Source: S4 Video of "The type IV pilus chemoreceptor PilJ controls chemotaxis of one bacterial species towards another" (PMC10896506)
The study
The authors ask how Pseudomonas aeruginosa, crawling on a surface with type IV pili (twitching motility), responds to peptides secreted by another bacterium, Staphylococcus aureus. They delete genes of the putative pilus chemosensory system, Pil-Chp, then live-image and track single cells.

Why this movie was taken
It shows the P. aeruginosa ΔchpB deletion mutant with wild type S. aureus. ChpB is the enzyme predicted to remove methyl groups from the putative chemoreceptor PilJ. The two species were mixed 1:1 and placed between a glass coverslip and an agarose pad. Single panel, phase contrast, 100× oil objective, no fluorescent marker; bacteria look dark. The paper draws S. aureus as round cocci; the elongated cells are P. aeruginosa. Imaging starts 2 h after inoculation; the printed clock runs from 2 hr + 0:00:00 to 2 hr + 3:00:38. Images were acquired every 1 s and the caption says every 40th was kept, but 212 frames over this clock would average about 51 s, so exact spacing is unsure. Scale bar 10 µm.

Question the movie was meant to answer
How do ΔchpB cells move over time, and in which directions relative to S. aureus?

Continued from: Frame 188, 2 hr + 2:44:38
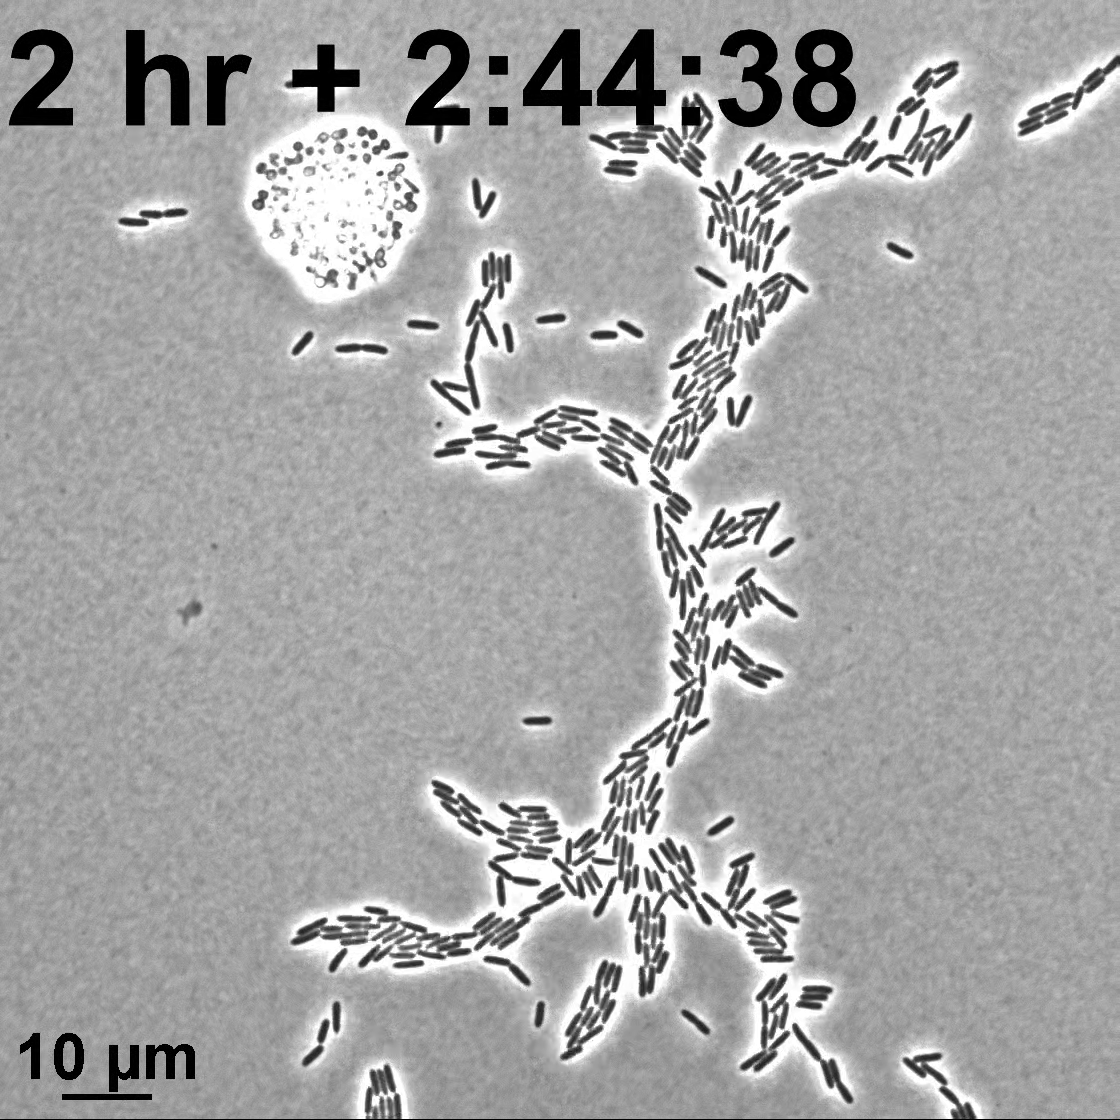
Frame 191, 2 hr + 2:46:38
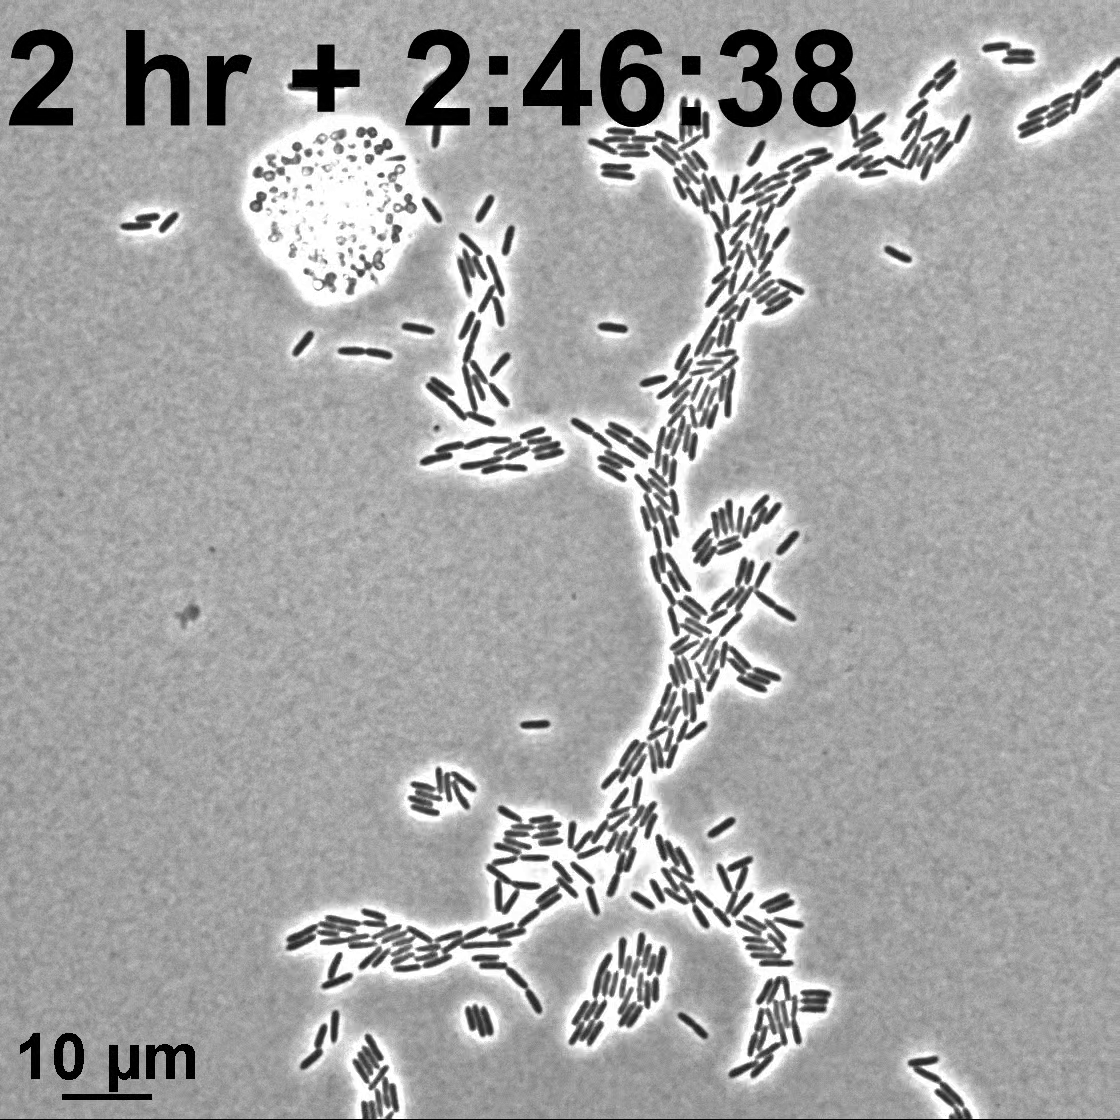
The ΔchpB rods are closing the gap to *S. aureus* from both sides while the wider colony sheds groups in other directions. One of the rods that had lain along the facing rim swung outward within 40 s, then slid along the edge toward the approaching packet and now lies just off the cocci. The V ahead of the packet held for about 40 s; then one of its rods slid back to meet the packet's lengthening head, while the other stayed where it was. The packet's front is now splayed and points toward the cluster. These turns and short slides fit pilus pulling, between neighbours as much as toward a distant target.

Other scouts did not persist. The one beside the raft's flank rejoined within 40 s, and only one of the three farther out remains; the others' fates are unclear.

Against any shared heading, a pair left the forward group at roughly 4 µm/min, away from the cocci. The rear fan's middle lobe tore free on the far side and merged with the detached packet there. The splayed pair seen last time probably joined a flank group, which then broke off. Such fast joining and breaking again implies pilus pulling on neighbours. Motility stays strong; approach remains local and selective.

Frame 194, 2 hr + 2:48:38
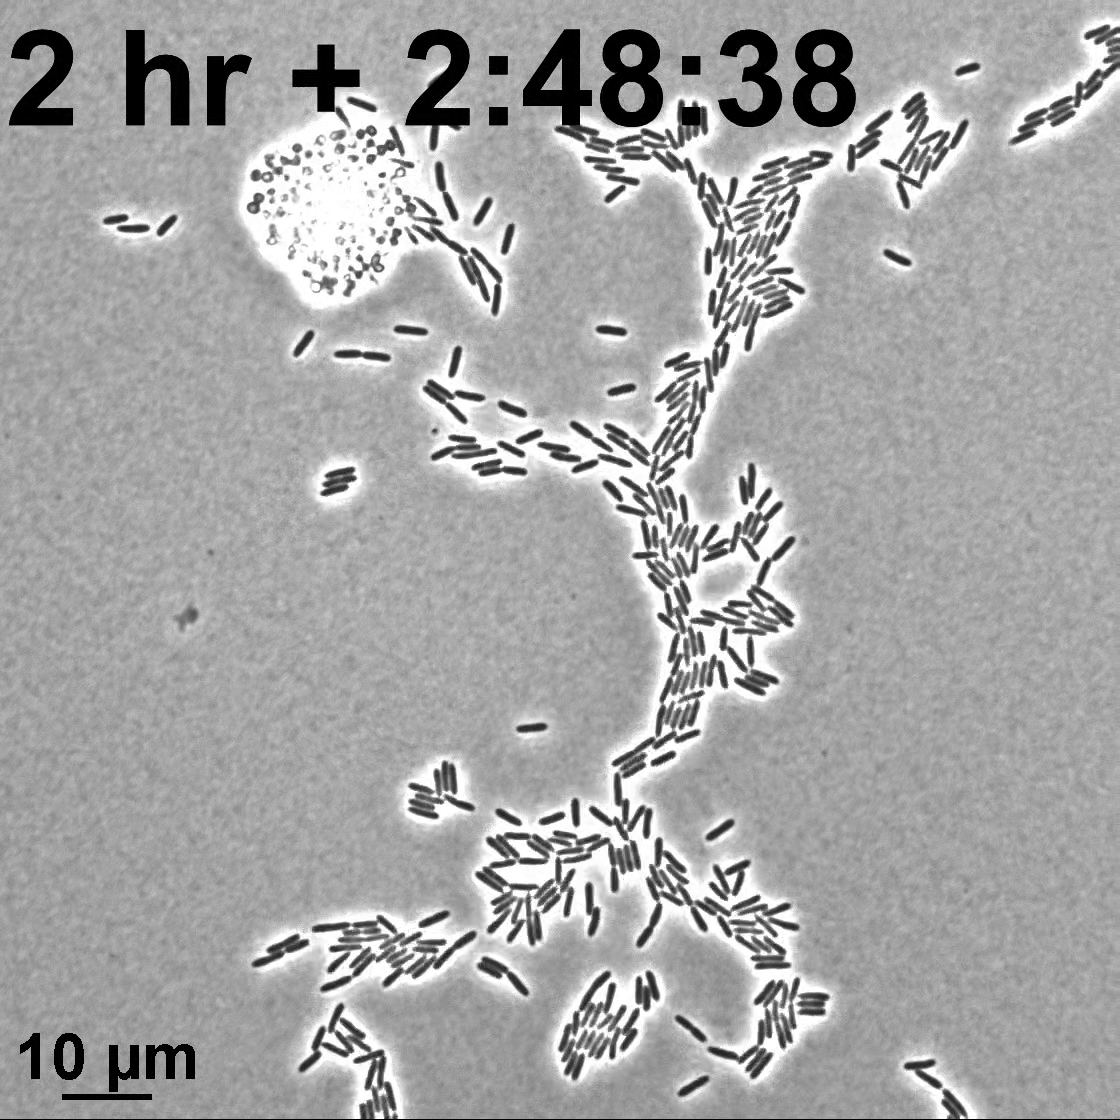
Some ΔchpB rods are now linked to *S. aureus* as a connected stream, the strongest local approach so far. The rod just off the rim stood end-on against it within about 40 s, and two others lay along the edge just above. By two minutes rods gathered at that point met rods advancing from the packet, forming a short, splayed file from the rim to the packet's front. The packet drained and then broke behind them, leaving a few stragglers, so cells advanced by pilus pulling rather than growth. Leading rods may have drawn neighbours along or left a track. Yet two rods only a few micrometres from this stream hardly moved, so nearby cells do not respond alike. The file reaches the cluster's edge without visibly opening it, and how long the link lasts is untested.

Against a shared heading, a trio left the neighbouring arm at up to about 9 µm/min, passing sideways without nearing the cocci. The pair that left the forward group merged with the leading packet. Meanwhile, the arm rejoined the raft, a far-side flank group reattached, and the front tore from the forward group, so links remain reversible.

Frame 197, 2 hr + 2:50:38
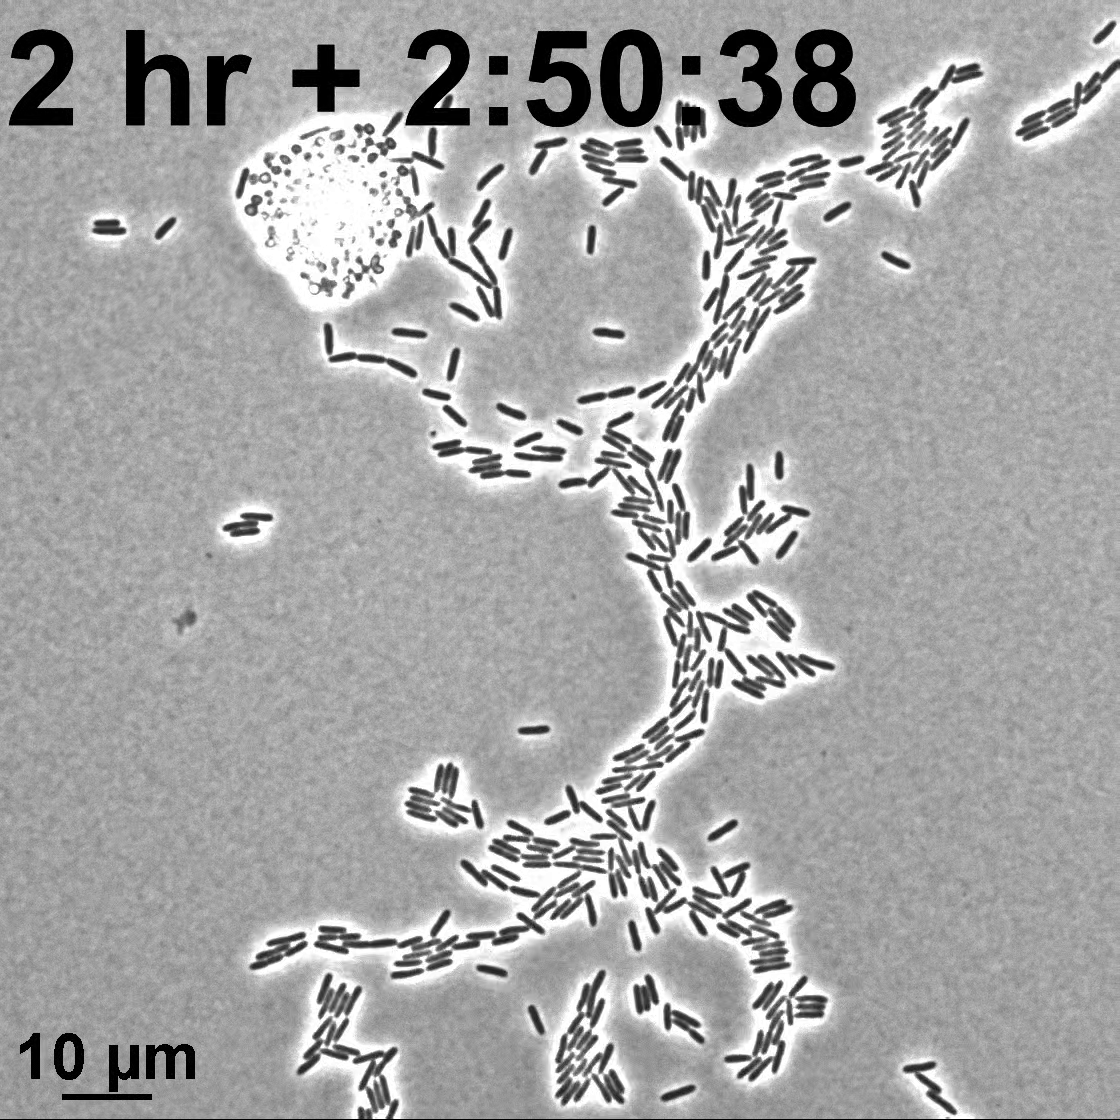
The ΔchpB rods at *S. aureus* now hold their link for longer. The splayed file kept touching the rim throughout, and one of the two formerly idle rods beside it joined, so some contacts last at least two minutes. On the cluster's far side, a rod slid along the rim over about 80 s and lies flush against the cocci.

A second supply line is forming. Rods below the facing edge linked end to end within about 80 s, with the lead rod pointing at the cocci from roughly 2 µm. The raft's front arm meanwhile sent a broken row of rods toward the contacting file. Pilus pulling along neighbours or old tracks could guide these lines, as could residual sensing.

Against a shared heading, the trio slid about 11 µm, fast then slowing, and ended farther from *S. aureus*, while the far-side in-line rods folded without approaching. The raft's rear parted from the fan and rejoined, and the detached rear arm stretched into a file and reconnected, too fast for growth.

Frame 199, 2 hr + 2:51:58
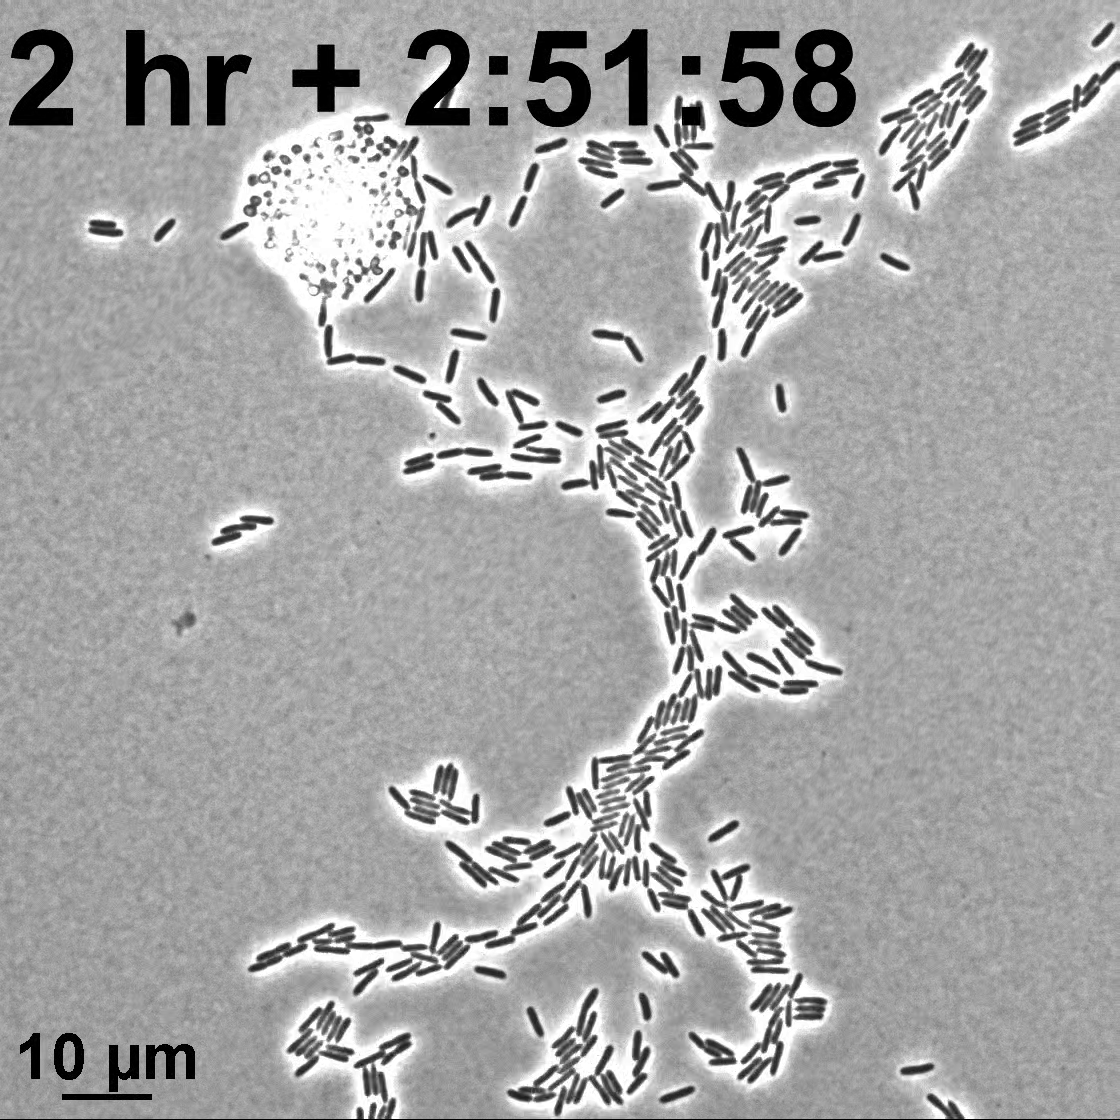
The ΔchpB rods have completed a second line to *S. aureus*. Within about 40 s, the lead rod below the cluster's tip advanced roughly 3 µm into contact, leaving the file behind it. Within the next 40 s another rod filled the gap, so the file now runs nearly continuously to the cocci. The rods behind barely shifted, so the replacement was probably not fed forward by the file; it may have come from the lower rim, where one of two rods disappeared at the same time. Lines can therefore be assembled by cells circulating at the cluster as well as by cells arriving from the raft.

Contact at the facing rim looks looser: a few rods lie against it, but those behind spread into a spaced row as the splayed file opened. On the far side, the rim rod probably slid around and now points outward. *S. aureus* still holds visitors unevenly.

Against a shared heading, one scout probably moved about 12 µm to meet another, ending farther from the cocci, and a rod left the far flank, mostly within 40 s. The raft's front linked with the forward group, then separated, while its neck thinned almost to breaking, too fast for growth. Local approach continues without colony-wide direction.

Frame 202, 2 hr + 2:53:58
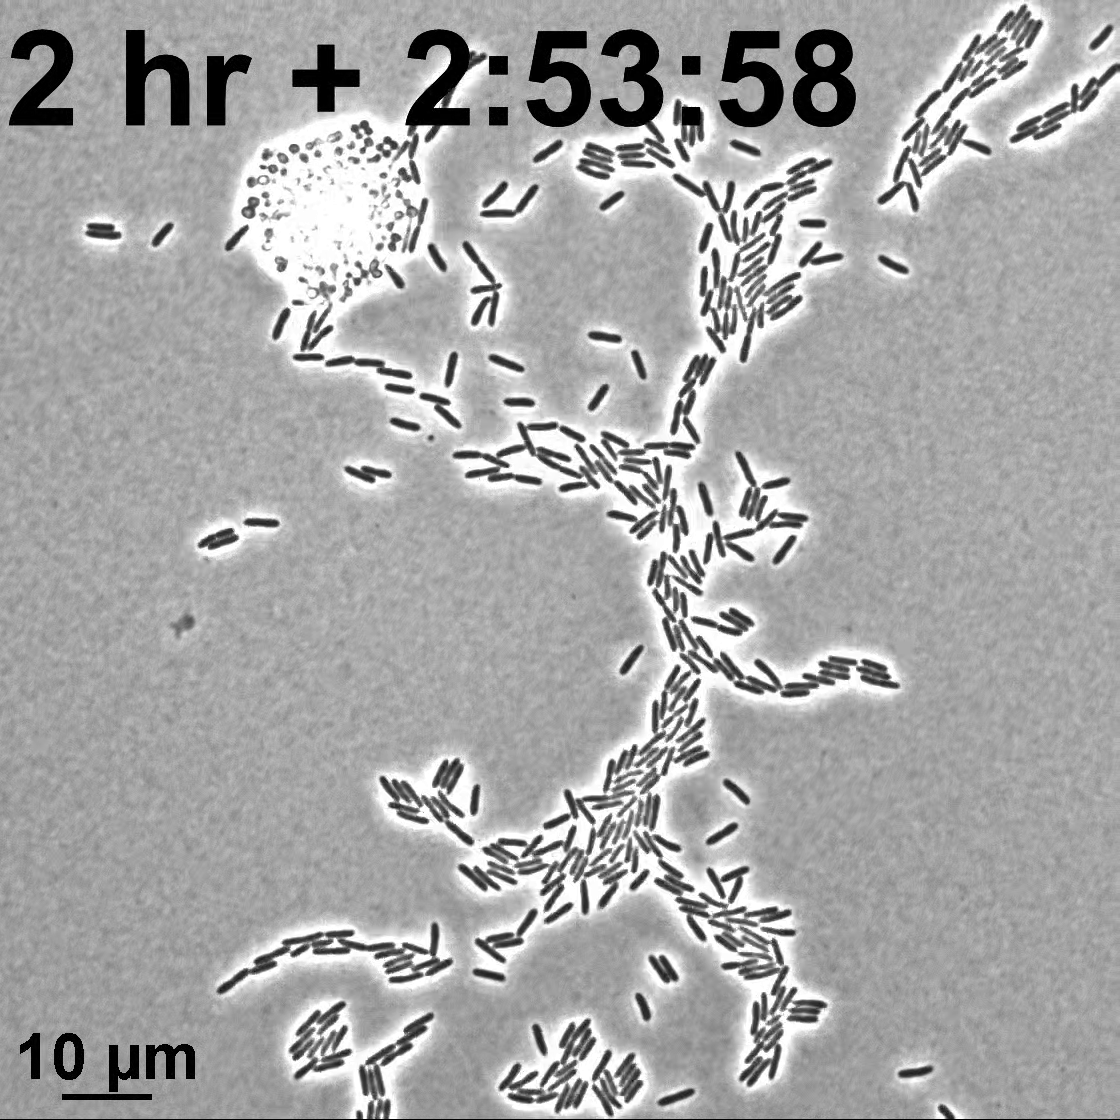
The ΔchpB rods keep arriving at *S. aureus*, but their links to it are short-lived. At the cluster's lower tip, the second line's contact became a splayed group of about three rods, with another rod just off the edge. The file behind stayed beside the cocci while separating from its packet. At the facing rim, rods bridged to the spaced row by 80 s, yet 40 s later that bridge was gone and three rods sat several micrometres back. Other rods extend past the cluster in a line, partly hidden by the clock. Such pull-up and release fits pilus retraction, perhaps with reversals, more than capture.

Against a shared heading, a pair left the facing packet, mostly within 40 s, moving about 6 µm sideways. The far-flank lobe drew into a file that lengthened about 6 µm away from the cocci. The forward group briefly joined the raft, then parted and stretched outward, while a rear arm broke off. Rods probably pull on neighbours here too. Local approach persists without retention or colony-wide direction.

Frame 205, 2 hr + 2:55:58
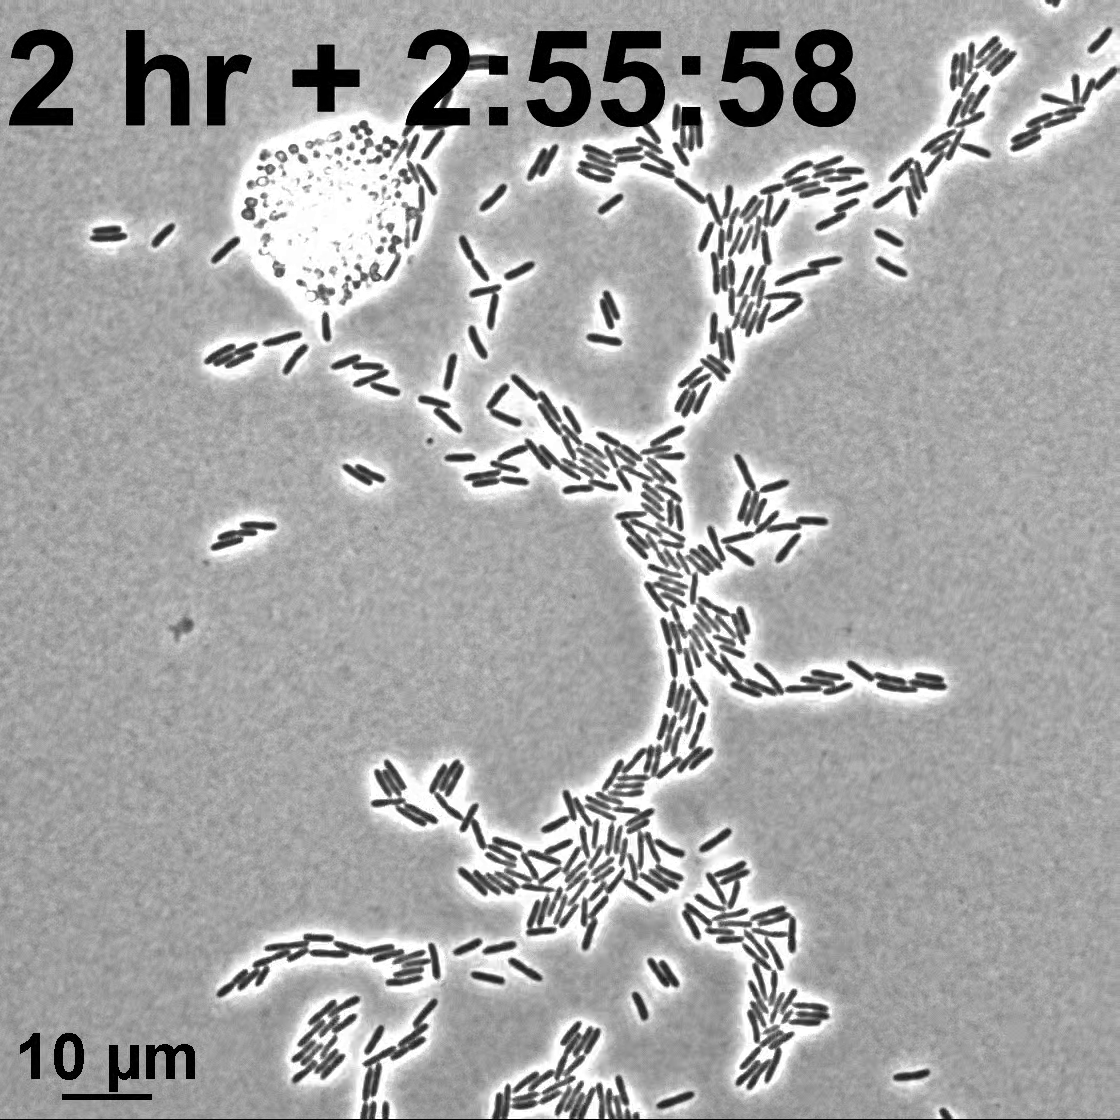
The ΔchpB rods keep exchanging places at *S. aureus*, with arrival, sliding and departure side by side. At the lower tip, the second line's splayed contact broke up within about 80 s: most of those rods slid past the cluster, ending up to about 8 µm to the side, while one rod now points end-on at the tip and the supply file has parted behind it. At the facing rim, the rod just off the edge disappeared within 40 s as rods came to lie flush along the cocci, so it probably joined them. Pulling and pivoting by pili fits this turnover, and the cluster stays intact.

Rods also seem drawn to each other. Three separate scouts gathered within 80 s, one crossing about 10 µm, without nearing the cocci; two others rejoined the facing arm. Pili binding neighbours, or chance meetings, could explain this.

Against a shared heading, the far-flank file lengthened another 5 µm away, the raft's front stretched toward the forward group, and a rear arm tore from the fan.

